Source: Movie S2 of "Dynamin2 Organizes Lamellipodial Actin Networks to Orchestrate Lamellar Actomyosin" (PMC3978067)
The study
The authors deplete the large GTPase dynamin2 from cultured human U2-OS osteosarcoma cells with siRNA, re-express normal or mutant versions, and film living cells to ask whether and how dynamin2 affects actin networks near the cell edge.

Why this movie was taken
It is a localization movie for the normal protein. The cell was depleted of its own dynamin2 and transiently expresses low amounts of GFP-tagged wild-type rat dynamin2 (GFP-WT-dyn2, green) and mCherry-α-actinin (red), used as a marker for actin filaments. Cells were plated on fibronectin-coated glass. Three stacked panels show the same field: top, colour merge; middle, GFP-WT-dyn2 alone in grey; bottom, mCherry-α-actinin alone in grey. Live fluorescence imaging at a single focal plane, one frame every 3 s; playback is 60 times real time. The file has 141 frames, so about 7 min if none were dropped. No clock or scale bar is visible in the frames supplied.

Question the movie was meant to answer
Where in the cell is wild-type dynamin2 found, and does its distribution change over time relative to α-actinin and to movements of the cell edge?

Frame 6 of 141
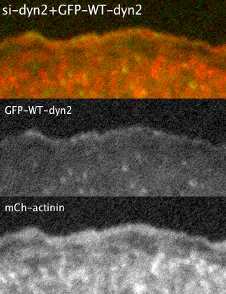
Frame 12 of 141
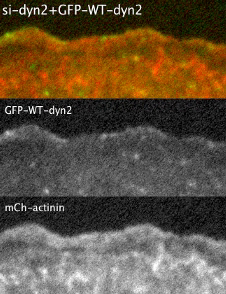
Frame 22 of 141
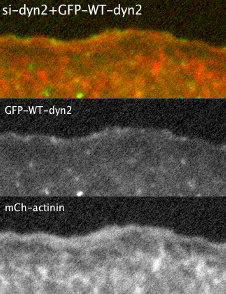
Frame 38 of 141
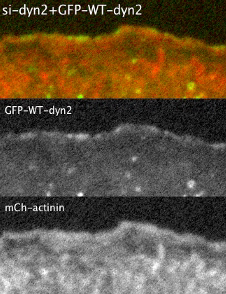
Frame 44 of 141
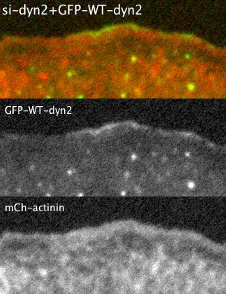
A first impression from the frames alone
The dynamin2 rim arrives with or just after the fastest edge advance and leaves while α-actinin remains. Seen: rim segments line stretches that are moving or have just moved (left bulge at 9-12, trough and left shoulder at 41-45, left bulge at 53, lower right flank at 105-113), then thin while the α-actinin band stays. The earlier measurement in the summary put the dynamin2 peak about 3-6 s after fastest advance. Inference: dynamin2 joins actin or membrane that has just been made, so it may stabilise or remodel young network, or retrieve membrane as the burst ends, rather than trigger advance. The companion-movie result in the notes, with no comparable rim without the proline-rich domain, favours partner binding over passive filling. The lag is only one or two frames, so its exact size is uncertain.

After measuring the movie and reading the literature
Dynamin2 marks the moving edge, then fades
In one filmed human cell, dynamin2 gathers along a stretch of the cell's edge as that stretch pushes outward, is brightest about 3 to 5 seconds after the edge moves fastest, and then fades over several seconds, while the actin marker alpha-actinin hardly changes.

First, what could not be tested: there is one wild-type cell, sampled every 3 s, with no cortactin, Arp2/3, membrane or volume marker. Cause and function are therefore untested.

What is seen is clear. In this cell dynamin2 at the free edge follows recent advance. With the edge traced from α-actinin alone, rim brightness correlates with forward velocity at 0.54-0.56 and peaks 1.5 frames (4.5 s) after fastest advance, or 1.0 frame with local background subtracted. In 15 of 17 bursts the rim peak followed the velocity peak; in 2 it coincided. Over 20 bursts the rim averaged 1.71 times its earlier level and α-actinin 1.02 times. The first reader's observation holds.

It is not a method artefact: the channels' edges move together within 0.1 frame, frames are not repeated, synthetic rims without lag return about none, and all six sub-blocks of the movie show a positive lag.

The rim starts while the edge is accelerating; its half-rise trails velocity by 1.0 frame and its half-fall by 2.1. Deeper bands peak later. This fits dynamin2 joining new network and being lost within seconds. Whether the lag is retention or a delayed step is open: a memory model fits slightly better (0.65 against 0.62), but a synthetic pure delay of 1.5 frames matches the observed lag better than the memory models tried.

Two of four companion cells, both GTPase mutants, show the coupling; the ΔPRD and K5E5 cells show no matching raw-rim peak, and noise-degraded wild-type data still do. The nulls are imperfect: ΔPRD has a later local-contrast correlation of 0.32 at 4.4 frames, and K5E5 tracks poorly. Specific binding is favoured over volume filling, not proven. Stabilising, remodelling and membrane retrieval remain untested; a trigger role is disfavoured by timing.

The source paper already reports enrichment on advancing protrusions and near absence on retracting ones, with kymographs in Fig. 2B, and suggests preference for new actin. In this cell retracting rims are about as bright as still ones. No lag was found in what was read. Velocity-lag analysis of other edge proteins is established (PMC5923236), and Dyn2 kymographs at ruffles exist (PMC8648671). What is left as new is a number and the contrast with α-actinin. The longer rim in S61D is a one-cell lead that T141A does not support. Next: sub-second imaging with cortactin and a volume marker in several cells per construct.

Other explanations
1. Membrane binding or retrieval as the burst ends, about 15%. For: late fall; dynamin acts in endocytosis. Against: it starts during acceleration, looks continuous rather than punctate, and K5E5 (reduced F-actin affinity) lacks the rim, although K5E5 is also abnormal at endocytic sites (paper).
2. Separate delayed recruitment step, about 15%. For: cross-correlation +1.5 frames and the synthetic match; a no-memory fit with about 1 frame delay reaches r 0.62. Against: fall lags more than rise, slightly better memory fit.
3. Thickness or volume, about 8%. For: the authors invoke volume for mutant patches; ΔPRD shows a late local-contrast correlation (r 0.32 at +4.4 frames). Against: ΔPRD raw rim is about -0.1 near the WT lag, α-actinin changes 2% while GFP rises 71%, and a diffuse marker anticorrelates with velocity in PMC5923236. No volume marker in this cell.
4. Channel offset, threshold bias or drift, about 2%.
5. Dynamin2 triggers advance: disfavoured. r is only 0.06 at -2 frames, though 0.22 at -1; depleted cells still protrude (paper).

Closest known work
Nearest: PMC3978067 (source, opened). Same: enrichment on advance, loss on retraction, PRD and stalk dependence, GTPase mutants retained. New here: only the lag, the slower fall, and the contrast with α-actinin, in one WT cell.
PMC8648671 (opened, passages): Dyn2-GFP with βPix-RFP on lamellipodia and ruffles of SW480 cells, with kymographs; no velocity lag in the passages read.
PMC5923236 (opened, passages): time-lag correlation of edge velocity with actin, Arp3, VASP and a diffuse marker; same kind of analysis, no dynamin in the passages read.
PMC13015326 (queried; only its reference list matched, so not a test). PMC10724141 (search opening only): Rac activity coupled to protrusion.
Older dynamin2-lamellipodium papers cited by the source did not come up in searches and were not read.

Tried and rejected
- First edge tracer fell into dim gaps; replaced by a connected-mask edge with no jumps over 5 px.
- Impulse-response fit: coefficients alternate in sign, largest at +2 frames; not relied on.
- Edge offset between channels as a delay measure: it follows rim brightness too, so edge-edge lag was used.
- Claiming retention rather than delay: the model fit leans one way, the synthetic test the other.
- T141A half-rise lag is 0.07 frame (-2.25 to 1.37), and ΔPRD event traces are too noisy for half-times. K5E5 edge tracking is poor (2% jumps), so its null is weak.
- An earlier draft misquoted the WT half-times; the values here are those of a check.

